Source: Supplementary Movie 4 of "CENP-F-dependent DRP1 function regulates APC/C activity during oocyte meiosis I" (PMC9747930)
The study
The authors use fully grown mouse oocytes maturing in culture to test what the proteins CENP-F and DRP1 (best known for mitochondrial fission) do during meiosis I. They remove a protein acutely by Trim-Away: injected Trim21 mRNA plus an antibody sends the antibody's target for degradation.

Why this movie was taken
It is the DRP1-depleted condition (label: TRIM21+anti-DRP1), to be compared with a separate movie of an oocyte given TRIM21 and control IgG. The oocyte was also injected with mRNA for mCherry-Securin (red); securin is a separase inhibitor and APC/C substrate, and red brightness reports the amount of the tagged protein. Single panel, one oocyte, red channel only, with no DNA or spindle marker. Live imaging on a Zeiss LSM780, 40x objective. The printed clock is hours:minutes after nuclear envelope breakdown (NEBD), 00:00 to 09:30; 116 frames, so roughly 5 min apart (calculated, not stated). No scale bar is visible in the frames shown. The stage at which the antibody was injected is not stated for this movie.

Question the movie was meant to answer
How does the mCherry-Securin signal behave over time after NEBD in an oocyte depleted of DRP1?

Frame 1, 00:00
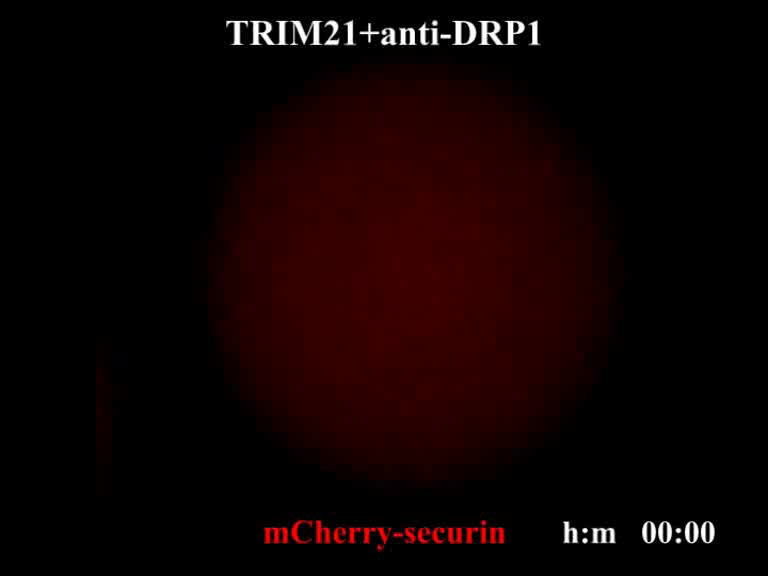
This mouse oocyte has just broken down its nuclear envelope and is entering meiosis I, a division that will take hours while it assembles a spindle and attaches paired homologous chromosomes. Securin, together with cyclin B1–CDK1, holds separase inactive during this time, so the cohesin joining chromosome arms stays intact. In normal oocytes the spindle checkpoint restrains APC/C-Cdc20 until attachments are adequate. APC/C then marks securin and cyclin B1 for proteasomal destruction, separase cuts cohesin, homologues part and a polar body is extruded. The reporter's brightness reflects the balance of two processes, translation of the injected mRNA and destruction of the protein, so a steep fall would indicate APC/C activation. Trim21 and the antibody should have removed DRP1, and the test is whether that fall still comes, and when.

At 00:00 mCherry-Securin is faint and spread through the whole round cell, with no distinct nuclear compartment, as expected once nucleoplasm and cytoplasm have mixed. Little reporter has accumulated, probably because translation is recent or because APC/C-Cdh1, known to limit securin around prophase arrest, has kept it low. The oocyte shows no polar body. The chromosomes, spindle and extent of DRP1 loss are not visible here.

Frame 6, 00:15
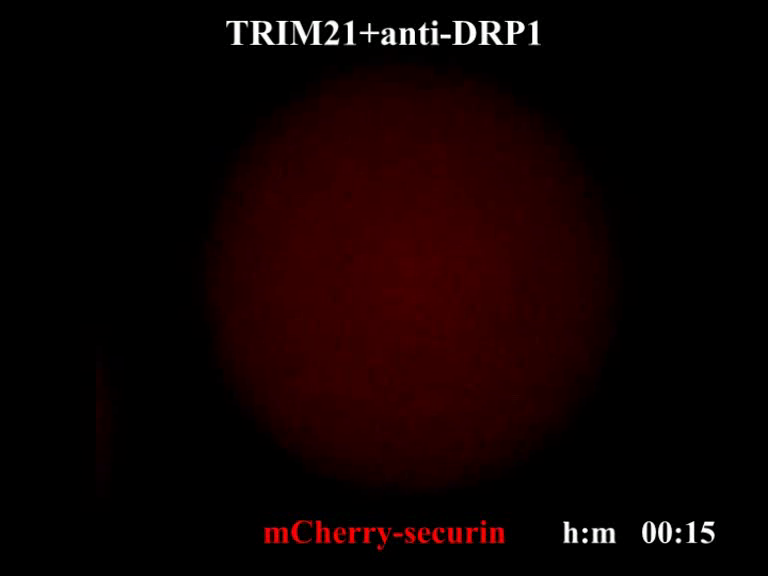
The oocyte keeps its securin pool almost unchanged in the first quarter hour after NEBD: mCherry-Securin is still faint and spread through the cell, at most marginally brighter near the centre. That gain is too small to read as a real rise, so synthesis of the reporter is at best only slightly ahead of its destruction. There is no sign of the steep loss that APC/C-Cdc20 activation would cause, and none would be expected so early, because in normal mouse oocytes the spindle is only starting to form and chromosomes are not yet stably attached. This interval therefore can't yet separate the DRP1-depleted oocyte from a control.

The cell stays round and undivided, with no surface bulge or polar body. The printed clock moves in a single 15-minute step here, so changes faster than that would probably be missed.

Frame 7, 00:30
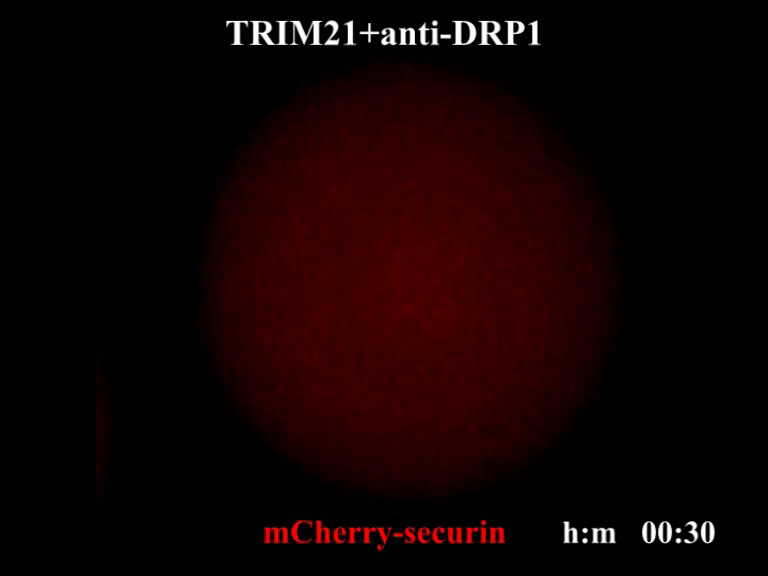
The oocyte has begun to add to its securin pool. mCherry-Securin rises by about a tenth between 00:15 and 00:30, in the middle and outer cytoplasm alike and in the same direction as the marginal gain noted before. Translation of the injected mRNA is therefore outpacing destruction, probably because APC/C activity toward securin is low, although the mRNA supply and mCherry maturation could also set the pace. A small focus change, hinted at by a slight widening of the outline, could contribute to this one step.

Securin remains spread through the cytoplasm; its faint mottling is at compression level and does not mark a spindle. The oocyte stays round, without a polar body. Half an hour after NEBD, normal mouse oocytes are also still hours from anaphase, so the absence of securin loss does not yet reveal an effect of DRP1 depletion.

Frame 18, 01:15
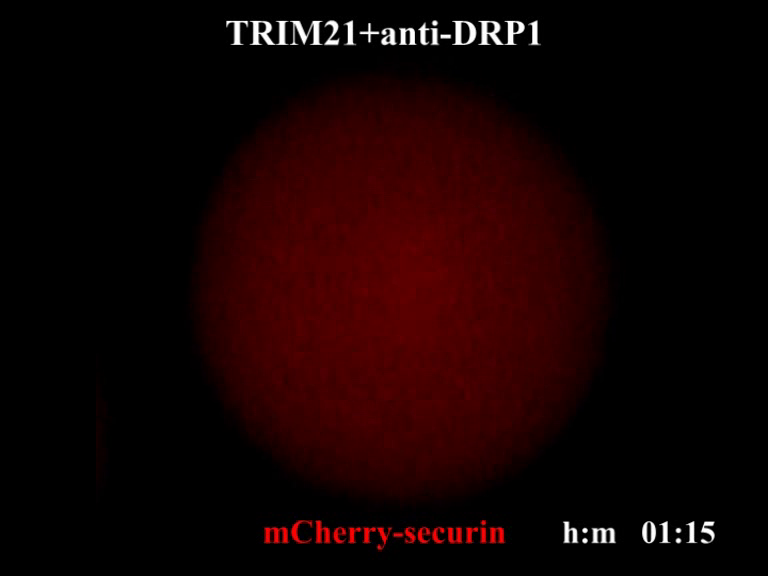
The oocyte goes on building up securin. mCherry-Securin brightens by roughly a quarter across the cytoplasm between 00:30 and 01:15, in steps with no reversal, so translation of the injected mRNA is outpacing destruction. That fits low APC/C activity toward securin, as in normal prometaphase oocytes, where the checkpoint and still immature attachments keep APC/C-Cdc20 restrained. It does not prove checkpoint activity, because abundant mRNA or continuing mCherry maturation could also raise the signal against some ongoing destruction.

The gain is cell-wide and proportional, so the centre stays about as much brighter than its surroundings as before. Greater cell depth there could explain this, and no spindle-shaped enrichment is resolved. The oocyte remains round, without a polar body. DRP1 depletion has therefore not prevented securin from accumulating early in meiosis I; whether securin is later destroyed remains open.

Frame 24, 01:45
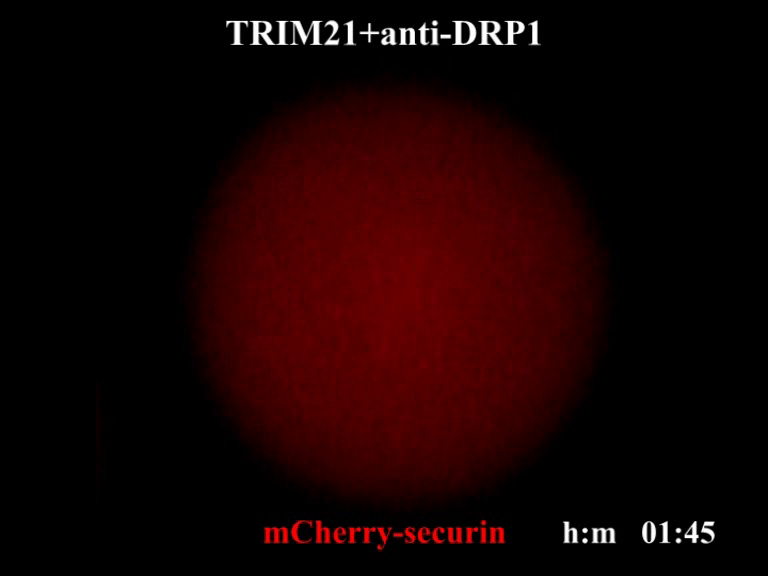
The oocyte goes on adding to its securin pool at about the same pace as before. mCherry-Securin gains a further 15% or so between 01:15 and 01:45, across the cytoplasm, and at no point falls back. Synthesis therefore still exceeds destruction, and the steep loss expected from full APC/C-Cdc20 activation has not begun. The last part of the gain arrives with a single new image at the end of the interval, so its pace within minutes is not resolved.

The brighter centre has soft edges and grades into the surrounding cytoplasm, so neither greater cell depth nor securin gathering around the chromosomes can be excluded. In normal mouse oocytes at this stage, microtubules are probably still organising around the chromosomes and kinetochore attachments are immature, so a growing securin reserve is expected. The cell remains round and undivided, and DRP1 depletion has produced no recognisable departure from that course so far.

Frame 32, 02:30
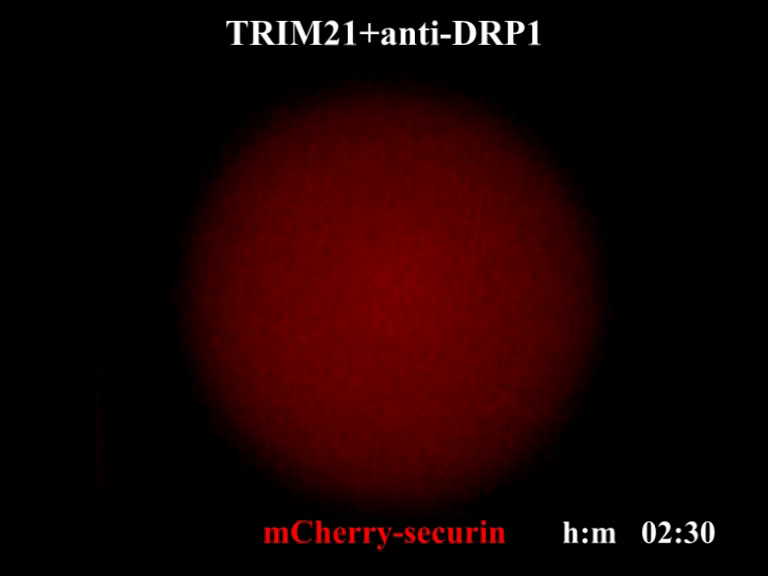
The oocyte is still stocking up on securin: synthesis continues to outpace destruction, and mCherry-Securin becomes modestly brighter across most of the cytoplasm between 01:45 and 02:30. The rise is gradual, with no sustained dip that would suggest APC/C has begun to clear the protein. The reporter is probably stable enough for ongoing translation to add to the pool, but synthesis and destruction cannot be measured separately here.

In normal mouse oocytes at this time, microtubules are typically still being sorted into a bipolar spindle and securin destruction usually lies hours ahead. Continued accumulation is therefore compatible with normal prometaphase and says nothing yet about whether DRP1 loss changes APC/C activation. The brighter interior still fades smoothly toward the periphery, without a spindle outline, and the oocyte stays round with no polar body.

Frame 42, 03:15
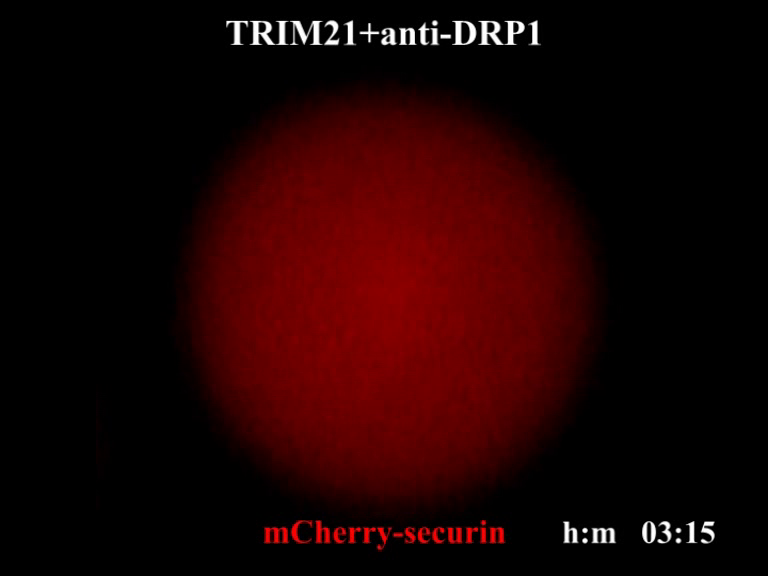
The oocyte is still enlarging its securin pool more than three hours after NEBD, so destruction has not caught up with synthesis. mCherry-Securin rises modestly across the cytoplasm between 02:30 and 03:15, in small steps with no reversal, continuing the earlier trend. APC/C-Cdc20 is therefore probably still largely restrained, although a low level of destruction could be hidden beneath continuing translation and mCherry maturation.

In normal mouse oocytes, the spindle is usually becoming bipolar around now, but many kinetochores still lack stable attachments and the main fall in securin comes later. This oocyte's rising securin fits that stage, so it does not yet distinguish DRP1 loss from normal progression. The soft central brightness still resolves no spindle, and the cell remains round without a polar body. The informative period lies ahead, when a control would be expected to turn from accumulation to destruction.

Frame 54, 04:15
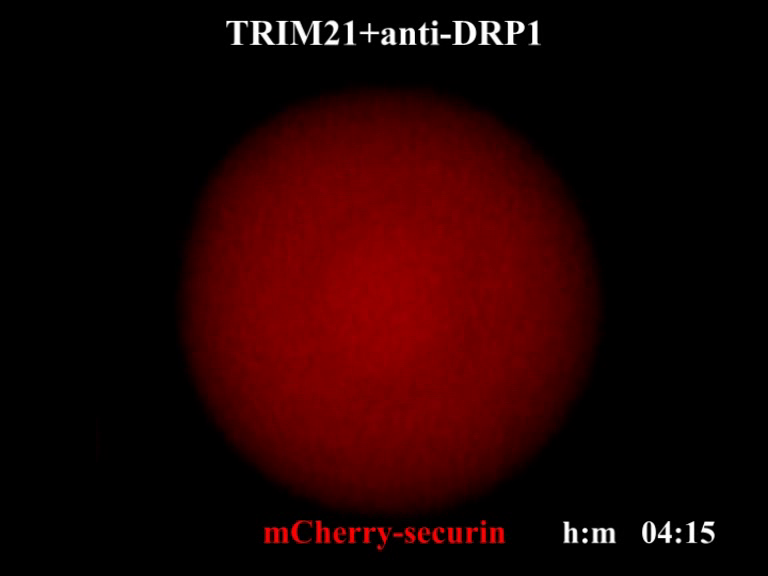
The oocyte is still gaining securin at four hours, but more slowly: synthesis stays ahead of destruction by a smaller margin. Between 03:15 and 04:15 mCherry-Securin brightens by about a tenth, with no sustained fall. The cell edge also becomes crisper by 03:30, probably from a focus shift, so part of the gain near the periphery may not be new protein.

The centre rises in proportion with its surroundings and stays about a quarter brighter than the mid-cytoplasm. In other mouse oocytes, endogenous and injected securin both gather on the meiosis I spindle (PMC8358270), so some of this central brightness may be a spindle-associated pool. The border is diffuse and there is no spindle marker, so cell depth or focus could also explain it.

In normal mouse oocytes, the bipolar spindle is usually present by now and kinetochore attachments are maturing, with the main securin loss beginning over the next few hours. This oocyte shows no such turn yet and remains round without a polar body, so no delay or block can be assigned to DRP1 loss.

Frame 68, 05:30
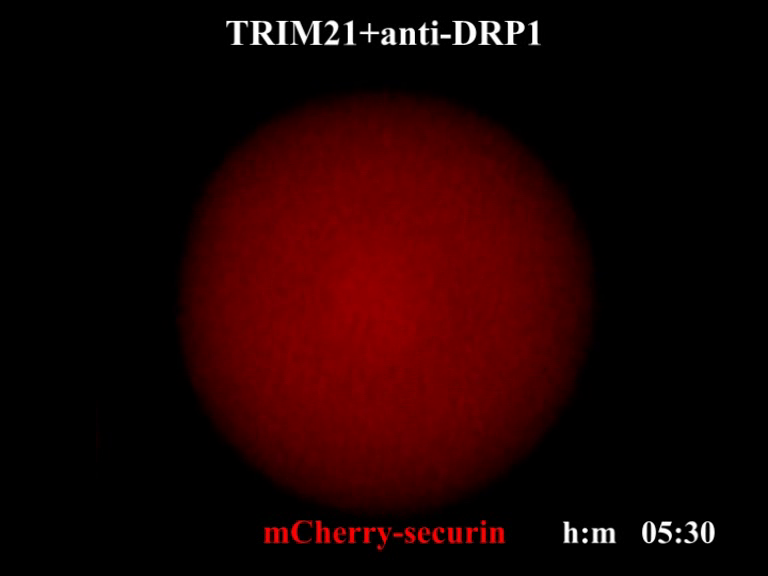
The oocyte has stopped adding to its securin pool and is probably beginning to lose it. mCherry-Securin still gains slightly until about 04:45–05:00, levels off, then dims across the cytoplasm by 05:15 and again by 05:30, to about 90% of its peak and a little below its 04:15 level. Destruction has therefore probably overtaken synthesis, as expected if APC/C-Cdc20 is starting to target securin while the injected mRNA is still being translated. The drop is small and the visible edge also draws in slightly, so a focus shift or photobleaching could contribute; only continued decline would secure this reading.

This turn is early for the study's conditions. The matching TRIM21+IgG oocyte is still accumulating securin at 05:30 and peaks only at about 06:30–06:45. In other work on mouse oocytes, significant securin loss comes about 6 hours after nuclear envelope breakdown and starts more than 2 hours before separase becomes active (PMC8280194). DRP1 depletion thus probably does not prevent the onset of destruction and may bring it forward, although one oocyte of each kind is weak evidence. The soft central brightness persists without a spindle outline, and the cell stays round with no polar body.

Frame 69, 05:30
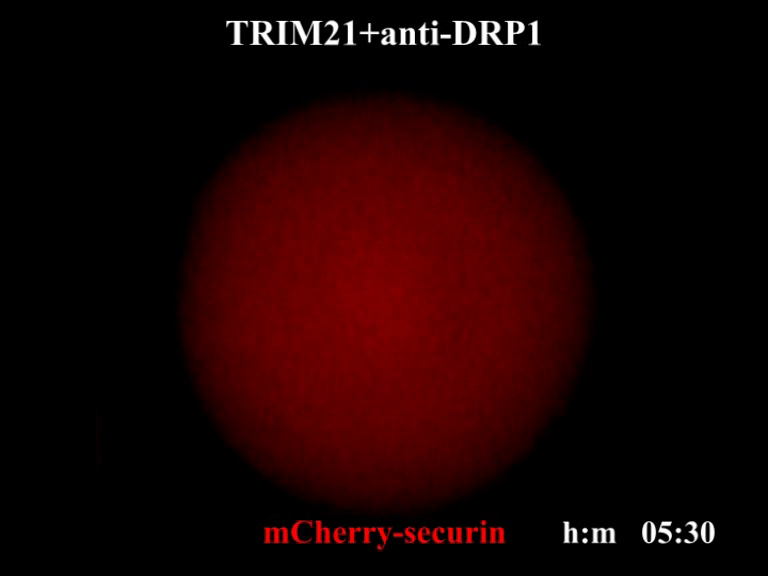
The oocyte is now losing securin faster than it makes it. mCherry-Securin dims by a further 13% or so through the whole cytoplasm, centre included, to just under 80% of its peak. This continues the fall noted from 05:15 and makes the onset of destruction more secure. The clock still reads 05:30, but the image and the clock are slightly out of step and this drop probably belongs to one 15-minute imaging interval, so it is not a loss within minutes. Photobleaching alone is an unlikely cause, because the signal rose for hours before turning. A focus shift also explains it poorly, since the outline stays in place.

The likely cause is APC/C-Cdc20 marking securin for the proteasome faster than translation replaces it, although reduced translation could contribute. The centre and the periphery lose securin in proportion, so no pool is visibly spared. Much securin remains, so separase is probably still largely inhibited, and the oocyte is round without a polar body. DRP1 depletion has not prevented destruction from starting; its depth remains open.

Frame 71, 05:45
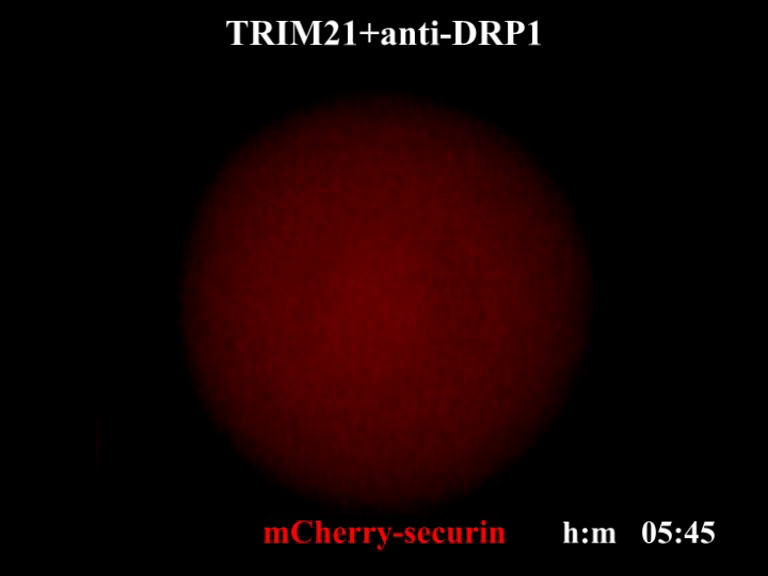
The oocyte is still clearing securin, and destruction now clearly outpaces synthesis. mCherry-Securin drops by a further 18% across the whole cytoplasm, centre and periphery alike, to about two thirds of its peak. The drop comes as one step, so it probably spans one imaging interval of about 15 minutes, and the course within that interval is not resolved. It is larger than the previous step, so net loss is accelerating.

A further drop fits sustained APC/C-Cdc20 activity, with the proteasome removing securin faster than translation replaces it. The outline changes very little, which argues against a large focus shift or cell shrinkage.

Considerable securin remains, and CDK1–cyclin B1 may still restrain separase independently, so falling securin does not yet mean that cohesin is being cut. The oocyte is round, without a polar body. DRP1 depletion has not prevented destruction from continuing. At this time the matching TRIM21+IgG oocyte is still gaining securin, so the decline looks early here.

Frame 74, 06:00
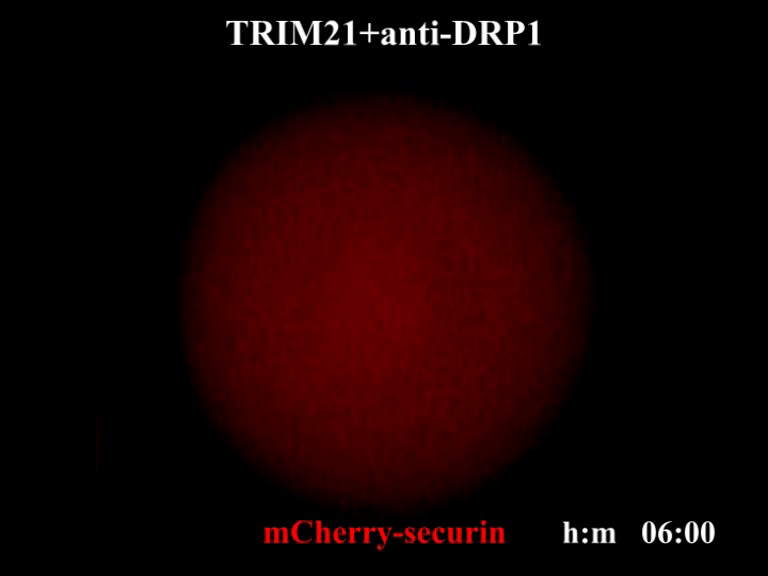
The oocyte's securin state cannot be read anew in this interval: the clock passes from 05:45 to 06:00, but the cytoplasm keeps the same fine pattern and the same mCherry-Securin level, so one acquisition is almost certainly still on show. The level, about two thirds of the peak, is that of the previous step, and nothing here indicates that APC/C-Cdc20 activity has eased or that translation has caught up.

The reserve that remains could still inhibit much of the oocyte's separase, and the cell is round, without a polar body. In normal mouse oocytes, securin, once it has turned, usually continues falling toward anaphase over the next few hours, so whether this DRP1-depleted oocyte continues its decline is the informative question.

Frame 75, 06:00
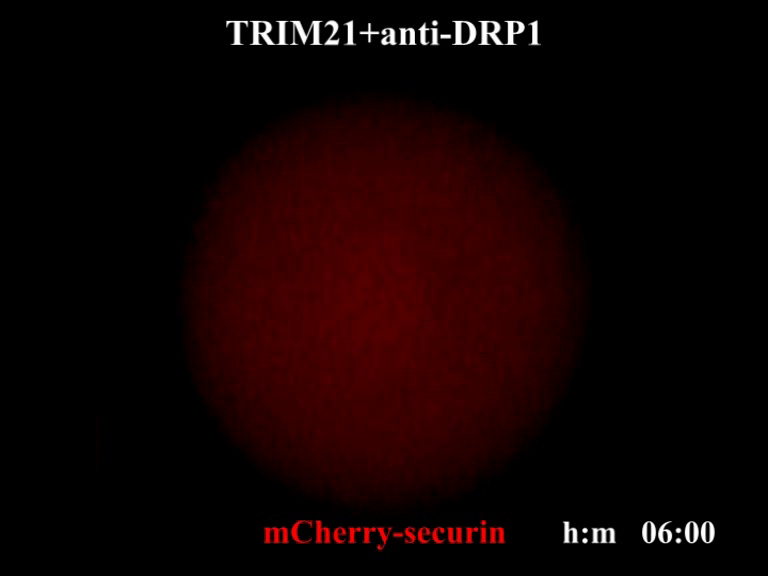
The oocyte is destroying securin steadily, and the unchanged level across the last clock step was no stall. mCherry-Securin drops by another fifth or so, through the centre and periphery together, to about half of its peak. Like the earlier drops, it comes with a new acquisition, about one per quarter hour, so this is the continuation of a sustained net loss whose course within each step is unresolved. Half of the accumulated signal has gone within roughly an hour of the first dimming.

APC/C-Cdc20 is probably marking securin for the proteasome well ahead of its replacement by translation. The cell outline stays in place and only its rim fades, so a focus shift or shrinkage is an unlikely cause.

Some securin remains and the oocyte is round, without a polar body, so there is no evidence yet that separase has been freed. DRP1 depletion has not prevented substantial securin loss in this oocyte. The matching TRIM21+IgG oocyte has not begun to lose securin at this time, which suggests an early rather than a blocked onset.

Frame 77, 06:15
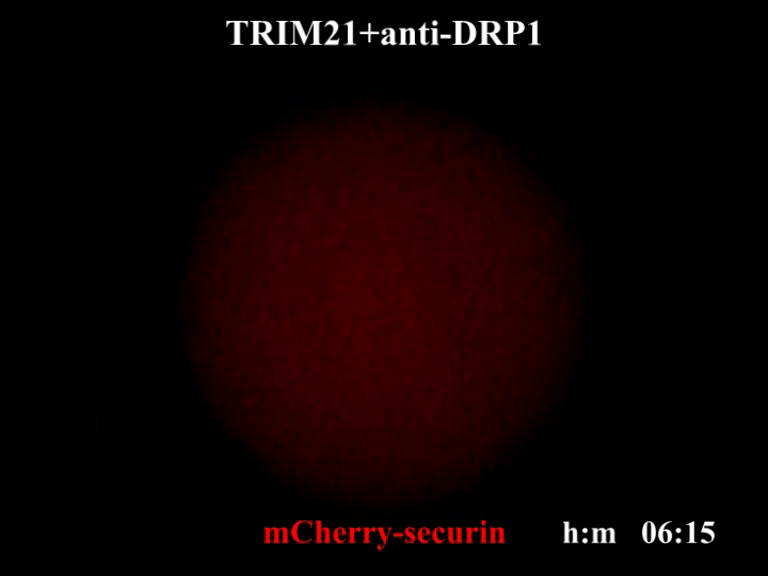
The oocyte keeps destroying securin: mCherry-Securin falls by another clear step across the whole cytoplasm between 06:00 and 06:15. The signal holds as the clock turns and then drops, which supports one acquisition per quarter hour and again hides the rate within each step. Repeated losses with no rebound fit APC/C-Cdc20 staying active, with the proteasome outpacing any continuing translation.

The soft central brightness is now flatter and merges more into the surrounding cytoplasm. Proportional loss from a thicker region would do this, and so would removal of any spindle-associated securin, so the change doesn't settle which it was. The central pool is at least not visibly spared.

Separase inhibition by securin is probably weakening, but some reporter remains and the oocyte is round, without a polar body. DRP1 depletion has not stopped securin destruction from progressing; whether division follows is still open.

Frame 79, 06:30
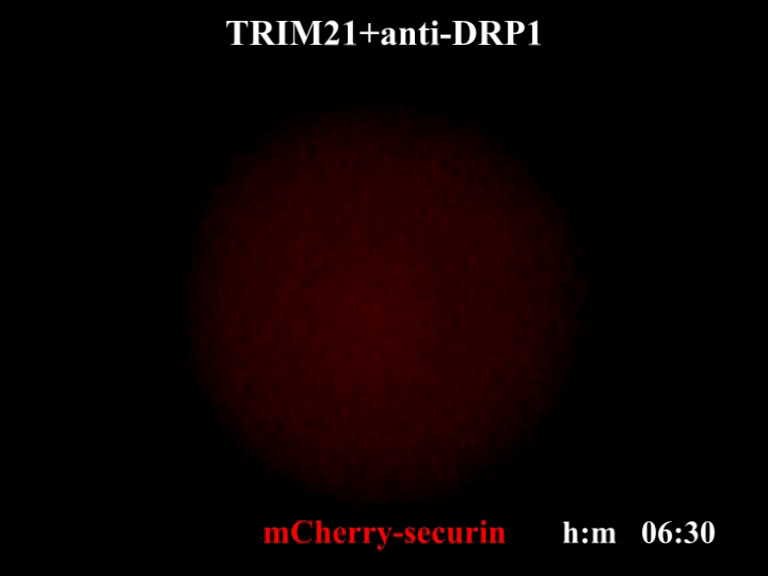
The oocyte continues to clear securin. mCherry-Securin drops by another 15% across the cytoplasm, leaving the cell visibly dimmer than at any time since the decline began and at about a third of its peak. Another loss without rebound fits continuing APC/C-Cdc20 activity, with the proteasome outpacing translation. The step is smaller than the last few, as expected when less substrate is left.

The remaining signal is brightest in a compact patch that now lies just off the cell centre, about 15% above the cytoplasm at the same depth elsewhere. A pool of securin held on the spindle would give this, and in other mouse oocytes securin is enriched on the meiosis I spindle until close to anaphase (PMC8358270). There is no spindle marker, and a tilt or focus shift could also unbalance the signal, so this identification is a guess.

Separase is probably losing more of its securin inhibition, but the oocyte stays round, with no polar body, and cyclin B1–CDK1 is not visible here. DRP1 depletion has not halted securin destruction.

